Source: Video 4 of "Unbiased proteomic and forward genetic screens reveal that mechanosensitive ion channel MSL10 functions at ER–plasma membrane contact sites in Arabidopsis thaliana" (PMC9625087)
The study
The authors look for proteins that work with MSL10, a plasma membrane channel, using proteomics, a genetic screen in Arabidopsis and live imaging. Among the proteins examined are synaptotagmins (SYTs), a family of integral endoplasmic reticulum (ER) membrane proteins studied at contact sites between the ER and the plasma membrane.

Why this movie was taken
It is one of four matching time-lapses (SYT5, SYT5 S66F, SYT7, SYT7 G427R). This one shows SYT7 with a single amino acid change, glycine 427 to arginine, fused to the red fluorescent protein mRFP (shown in magenta) and transiently expressed in abaxial epidermal cells of a tobacco leaf, 5 days after infiltration. Single panel, one colour. Images were taken every 3 s for 2 min; the printed clock (min:sec) runs from 00:00 to 01:57. The file has more frames than time points, so some images repeat. Scale bar 10 µm. A white arrowhead is drawn on the frames; the caption does not explain it.

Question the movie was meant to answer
Where in the cell is the mutant SYT7 protein, and how does its distribution behave over two minutes?

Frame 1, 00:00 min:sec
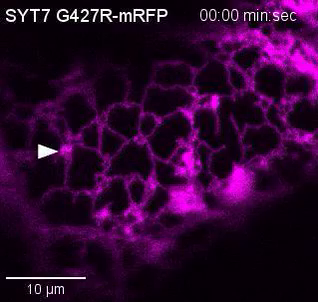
The mutant SYT7 is marking the cortical ER, the thin layer of ER tubules and small sheets pressed between the plasma membrane and the large central vacuole of a leaf epidermal cell. Its mRFP signal follows fine strands that meet at junctions and enclose dark polygons, mostly about 2 to 5 µm across. These meshes are gaps within one ER network, not separate cells, since a tobacco pavement cell is tens of micrometres wide.

In plant cells this network is normally remodelled by actin and myosin, which slide tubules and junctions, while some points stay anchored at ER-plasma membrane contact sites. Synaptotagmins work at such sites: they are held in the ER by a membrane anchor and reach the plasma membrane through lipid-binding C2 domains, two in SYT1 and SYT5 but one in SYT7, next to an SMP domain of a kind that can carry lipids. In Arabidopsis, SYT7 (CLB1) is found in a complex with SYT1 and SYT5 that is enriched at contact sites (PMC7337092). The movie asks whether SYT7 with glycine 427 replaced by arginine still sits in this ER, and which parts of its pattern persist or move.

At the start the protein is spread along the tubules and concentrated at some junctions, including the one at the arrowhead. Broader bright patches are probably ER sheets or thicker cytoplasm, though clustered, overexpressed protein is possible. One image cannot show which spots are anchored contact sites.

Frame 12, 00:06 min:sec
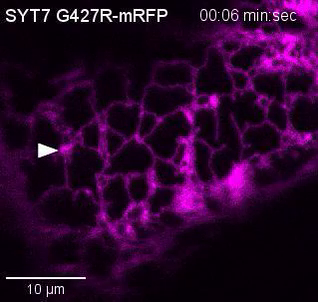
The mutant SYT7 stays in a connected cortical ER, and within 6 s that ER reshapes in some places while holding still in others. Much of the central mesh keeps its layout, and the junction at the arrowhead barely moves although its bright patch narrows. That fits tethering to the plasma membrane, but six seconds is too short to distinguish an anchored site from a slow junction.

Elsewhere the membrane is rearranging. A free-ended tubule hanging from the bright junction right of centre straightens and lengthens from about 4 to 5 µm, roughly 0.15 µm/s, so the ER is extending tubules into open meshes. The dense ER toward the upper right breaks into a finer, perforated lattice, and a strand nearby broadens at 3 s and is thin again by 6 s, suggesting membrane or cytoplasm passing along it. Toward the lower cell margin, a bright patch disperses as the adjoining polygons change shape. Actin-myosin pulling and streaming probably drive this, though small focus shifts could contribute at the margins.

The protein therefore travels with mobile ER as well as marking persistent junctions, so its bright patches are not all fixed contact sites.

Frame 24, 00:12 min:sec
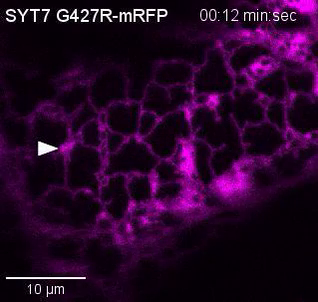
The cortical ER is losing tubules and reshaping dense patches within seconds, and the mutant SYT7 goes with the membrane. The clearest case is the free-ended tubule hanging from the bright junction right of centre, which had been lengthening until 6 s: it now shortens from about 5 to 4 to 2.5 µm over 6 s, roughly 0.4 µm/s, so the space around it opens up. Growth that switches to withdrawal within one image points to a lost pull or failed attachment at the tip, with membrane tension drawing the tubule back, though motor-driven withdrawal is possible. The junction at its base stays put.

To the left of that junction, a short strand enters an open polygon from its upper wall at 12 s but does not reach the other side, so the mesh is not yet divided. By 9 s the dense ER at upper right has reorganized, leaving a distinct perforated patch beside the lattice. A small ring of ER below it, about 1.5 µm across, keeps its place although its opening narrows. The central bright column fills in, consistent with tubule-sheet interconversion or flow of ER-rich cytoplasm.

The arrowhead junction persists through 12 s, which favours a stable site but does not prove plasma membrane attachment.

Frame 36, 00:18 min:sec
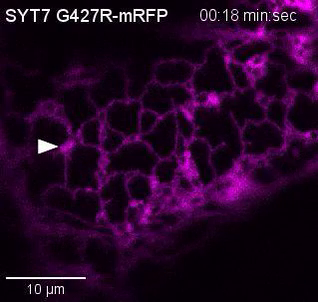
The ER finishes withdrawing one tubule and builds another, and the mutant SYT7 marks both. The free-ended tubule below the bright junction is a stub at 15 s and absorbed by 18 s, while its base junction stays. The partial strand seen to the left at 12 s has also been drawn back by 15 s. Two other free-ended tubules close by keep their length and tip position, so a free end does not by itself cause retraction; their tips are probably held, perhaps at the plasma membrane or on the cytoskeleton.

In the centre, the bright column thins and sprouts short projections at 15 s. By 18 s a tubule about 5 µm long runs from it to the strand above, splitting an open polygon. Myosin-driven extension along actin would be fast enough, though the tubule may instead have peeled off the neighbouring strand. At the base of the column the dense ER loosens into a fine lattice by 18 s, so the earlier filling was reversed, which favours passing ER or cytoplasm over a fixed protein cluster. At upper right, a small mesh stretches into a long polygon beside the shifting perforated ER.

The arrowhead junction and the tubule below it remain in place.

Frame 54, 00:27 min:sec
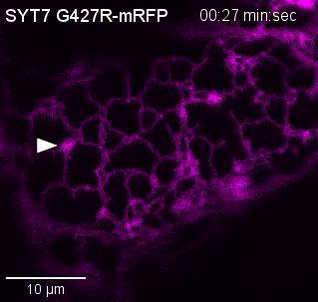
The cortical ER is opening dense patches into tubules while several sites hold, and the mutant SYT7 follows both behaviours. The central bright column loosens into a ladder of small meshes by 27 s, and along the lower margin the hazy dense ER opens around a rounded gap at 24 s, then shows separate tubules. At upper right, the perforated patch keeps its ring until 24 s and splits into finer meshes by 27 s. Sheet-to-tubule conversion fits, though ER-rich cytoplasm moving on would also thin these areas.

Connections turn over too. The tubule formed at 18 s appears by 21 s to have merged with its neighbour, closing the slit between them, and by 27 s a diagonal tubule cuts off a small triangular mesh beside it. Left of the bright junction, a strand spans a polygon by 21 s, slides toward the column and merges with that wall by 27 s, while a new cross-strand divides the polygon above it. Such sideways sliding and merging of tubules is a known form of plant ER remodelling (PMC4033215).

The two free-ended tubules keep their tips for another 9 s, strengthening the case that they are held. The arrowhead junction also persists, still rich in the mutant protein, despite this turnover.

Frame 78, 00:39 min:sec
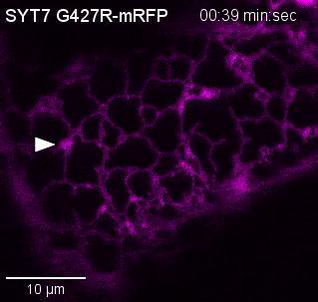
The cortical ER clears its central column and opens a new mesh at the base, while its most persistent sites hold. The dense ER-rich column extends toward the lower margin at 30 s, then thins; by 39 s its upper part is a single strand and a polygon about 4 µm wide has opened below. The mutant SYT7 leaves with this material, which again suggests flow along the strand, probably myosin-driven, together with conversion of dense ER to tubules.

Turnover runs both ways. The diagonal tubule seen at 27 s is gone by 30 s, merging two meshes, whereas below the arrowhead a faint strand rises from the lower margin into a large open mesh by 39 s. It points toward a short stub about 1 µm long on the mesh's upper wall but leaves a gap, so the mesh is not divided. The perforated patch at upper right gathers again into a compact ring, so its earlier splitting was reversible.

The bright junction right of centre keeps its position until 33 s, then spreads along the strand toward the column, so persistent brightness does not prove anchoring. The arrowhead junction, the short stub and both free tubule tips remain.

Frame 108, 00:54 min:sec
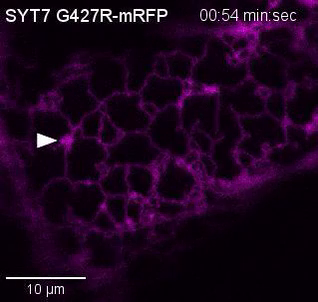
The ER rebuilds a tubule where it lost one, and the mutant SYT7 enters the new membrane. The bright junction right of centre has at most a faint stub beside it at 42 s, then puts out a tubule about 2.5 µm long by 45 s and extends it to about 4.5 µm by 48 s. That is roughly 0.5-0.8 µm/s, within reach of myosin moving along actin; the tubule is straight, as one under pull would be. Growth then slows, reaching about 5 µm at 54 s, with the tip close to one of the persistent free tips; fusion is not clear. An earlier tubule withdrew from this same junction, so it may be a favoured branching site.

At upper right, the perforated ER patch stretches into a ladder by 48 s and is drawn toward the cell edge by 54 s, leaving one strand behind. Below, the dense patch at the lower margin spreads into a flatter band, consistent with streaming.

The arrowhead junction persists, its slight shift shared by the surrounding network, and both older free tips remain.

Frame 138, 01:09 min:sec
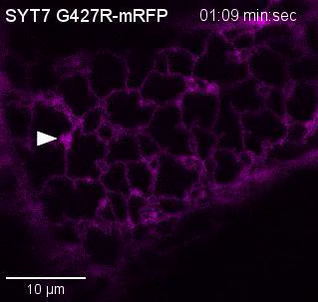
The ER completes a new connection: the tubule regrown from the bright junction right of centre reaches a Y-shaped tubule beneath it between 57 s and 1:00, and at 1:09 it still meets one arm of that Y, now slightly bowed. The mutant SYT7 is continuous along it, so tip contact followed by membrane fusion is probable; RHD3 GTPases are the likely fusogens in plants (PMC3866526). A tubule merely lying across another would look similar. The meeting point is beside the Y's three-way junction, not at its free tip: that short spur, about 1 µm away, is still there at 1:03 and 1:09, and the longer free-ended tubule nearby keeps its tip too. Beside them, a cross-strand appears at 57 s and by 1:09 borders a rounded mesh near the lower margin.

Near the arrowhead, ER-rich material spreads from a patch about 4 µm away, forming a thick band by 1:06 and brightening the neighbouring junction. Streaming along the strand explains this directional filling better than local protein clustering.

Elsewhere a small central ring closes and a nearby polygon is divided. The arrowhead junction and the tubule below it hold throughout, which favours anchorage without proving plasma membrane contact.

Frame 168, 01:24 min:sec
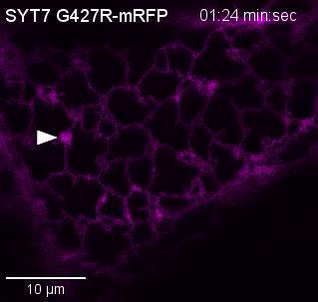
The cortical ER drains the thick band near the arrowhead, separating a mobile pool of mutant SYT7 from a persistent one. The band thins at 1:12, bulks up again at 1:15, draws back along the strand by 1:18, and by 1:24 is a small patch with only faint links to the neighbouring junction. This back-and-forth within seconds fits streaming of ER-rich cytoplasm better than stable protein clusters. The arrowhead junction stays in place and becomes a compact spot more than three times as bright as the typical strand, so its enrichment does not simply follow that flow. Anchorage is probable, but still unproven.

The tubule completed at 1:00 keeps its upper end at the bright junction, but its lower end slides about 2 µm along the arm of the Y-shaped tubule between 1:15 and 1:24, narrowing the mesh on one side and widening the other. A connection can thus last while its position moves, as in the lateral sliding known for plant ER (PMC4033215). The Y's free spur does not move with it, so that tip still looks held.

Below the arrowhead, a free-ended tubule grows into the large mesh from its left side, from about 2 µm at 1:15 to 3.5 µm at 1:21, then pauses. Near the lower margin, dense ER opens into distinct polygons, consistent with sheet-to-tubule conversion or departing cytoplasm.

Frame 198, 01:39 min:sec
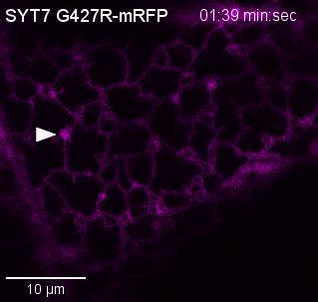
The ER lays down new strands while the mutant SYT7 retreats from some broad patches into compact spots. The bright junction right of centre smears downward from 1:27 and by 1:30-1:33 carries a broad tail, beside the older tubule that had swung aside. By 1:36 the junction is a compact spot again, and by 1:39 a straight strand runs from it to the Y-shaped tubule below. This is the third time ER has run down from this junction along nearly the same line, which strengthens the idea of a favoured track, probably actin. The patch above the arrowhead junction shrinks to two small foci, which could be stable sites or residues of departing ER-rich cytoplasm.

Below the arrowhead, the tubule that had been growing from the left crosses its polygon: it covers most of the remaining 3 µm by 1:27, is continuous by 1:30 and lasts to 1:39, shifting and bowing. Tip growth, perhaps meeting a strand from the lower wall, explains this better than a change of focus. By 1:39 closely spaced strands also enclose a narrow mesh near the centre.

The dense ER along the lower right margin thickens, consistent with streaming. The arrowhead junction keeps its enrichment and its tubule, with a small drift shared by nearby network.

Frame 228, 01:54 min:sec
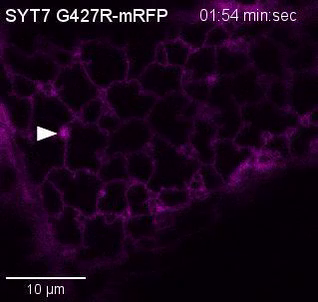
The cortical ER swaps connections around a persistent hub, and the mutant SYT7 follows. The bright junction right of centre keeps its place, but its downward strand, visible until 1:48, breaks up by 1:51 and is largely gone by 1:54, while the thick shaft below it thins. Above it, a cross-strand appears by 1:48; a stub rising from the junction at that time spans the gap to the cross-strand by 1:51, dividing a formerly open polygon. Tubule growth from the junction fits, since the stub is seen before the full strand; a focus change could account for some of the fading below.

A compact focus to the left of this hub is lost between 1:51 and 1:54, so not every bright residual spot was a stable site. The narrow central mesh also closes by 1:45, and the dense ER at the lower right margin opens a small gap at 1:54, consistent with a perforating sheet or moving cytoplasm.

The arrowhead junction and its tubule hold despite this turnover, again favouring anchorage, though one ER marker cannot show plasma membrane contact.

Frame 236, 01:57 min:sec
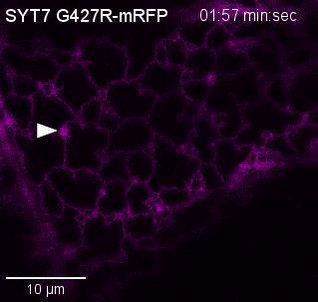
The cortical ER is still reshaping in the last 3 s, and the mutant SYT7 stays within it. Below the arrowhead tubule, the kinked lower and left walls of the large mesh draw into a smooth curve, and a strand cuts off a small mesh at its lower right corner; membrane tension, which shortens tubules and rounds meshes, probably explains the smoothing. The short stub on the upper wall of that mesh is unchanged. Along the lower right margin, the dense ER opens into a fine lattice above a thick band, continuing the perforation begun at 1:54. At the left margin, a diffuse streak gathers into a compact focus, probably moving ER-rich cytoplasm.

The arrowhead junction keeps its enrichment and its tubule, having persisted for nearly two minutes while neighbouring strands turned over. The movie thus shows mutant SYT7 throughout a mobile ER network and concentrated at a few long-lived junctions. Those are plausible ER-plasma membrane contact sites, but showing this needs a plasma membrane marker, and judging the mutation's effect needs the matching SYT7 movie.

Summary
The mutant SYT7 marks the cortical ER, a network of tubules and small dense patches that actin and myosin normally remodel in plant cells. Over two minutes the network kept much of its layout while individual connections turned over. One junction right of centre extended a tubule (00:00-00:06), withdrew it (00:06-00:18), grew another at roughly 0.5-0.8 µm/s (00:42-00:48) that met a Y-shaped tubule below by 01:00, and sent ER down nearly the same line again by 01:39. The second tubule's lower end then slid about 2 µm along its partner (01:15-01:24). Dense ER at the lower margin and in the central column opened into tubules and larger meshes between 00:00 and 00:54, through sheet-to-tubule conversion, departing ER-rich cytoplasm, or both. A band near the arrowhead filled by 01:06 and drained by 01:24. The arrowhead junction and its tubule lasted from 00:00 to 01:57. That junction shifted about 2.6 µm, but the whole network drifted with it, so it held its place within the network. The typical network signal fell by more than half, probably through bleaching together with departing ER-rich cytoplasm and some change of focus.

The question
Partly answered. The mutant protein lies along a connected tubular network typical of cortical ER, with enrichment at some junctions and patches (00:00, clear again at 00:54). It has two behaviours: most of it follows membrane that reshapes within seconds (00:18, 00:54, 01:24), while some stays concentrated at long-lived junctions, best shown by the arrowhead site in every time point through 01:57. Such persistence is expected of ER-plasma membrane contact sites, where SYT7 is known to be enriched with SYT1 and SYT5 in Arabidopsis (PMC7337092), but without a plasma membrane marker these sites are not identified. Nor does a steady bright spot show that the same molecules remain there. The matching SYT7 movie shows the same kind of picture, a remodelling cortical ER network with a lasting bright site at its arrowhead, so G427R causes no obvious relocation. With one cell each, at different network density, a smaller effect cannot be excluded.

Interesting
1. One junction extended and lost a tubule (00:00-00:18), grew another (00:42-01:00) and sent ER down nearly the same line again (01:27-01:39). It may be a favoured branching site, perhaps near an actin track. Confidence: good for the reuse, low for the cause. Test: co-image actin, and inhibit myosin or depolymerize actin.

2. Several short free-ended tubules held their tips while neighbours grew, withdrew or slid. The spur of the Y-shaped tubule stayed nearly the whole movie although a new tubule met the Y about 1 µm from it at 01:00; the longer free tip was clear to about 01:27, and a stub below the arrowhead lasted to 01:57. Free ends are therefore not always unstable or quick to fuse, and these tips may be tethered. Confidence: good that they stayed, low on the tether. Test: image with plasma membrane and contact-site markers, and ask whether held tips coincide with them.

3. The arrowhead junction became compact and stayed bright as the nearby band drained (01:12-01:24), rising from about 2.3 to 3.7 times the typical network signal over the movie. The mutant protein may be retained there, the site may simply hold more membrane, or clearing of dense ER may have lowered the comparison. Confidence: good for enrichment, low for retention. Test: normalize to a lumenal ER marker, and compare FRAP at the junction and on tubules, with wild-type SYT7 alongside.

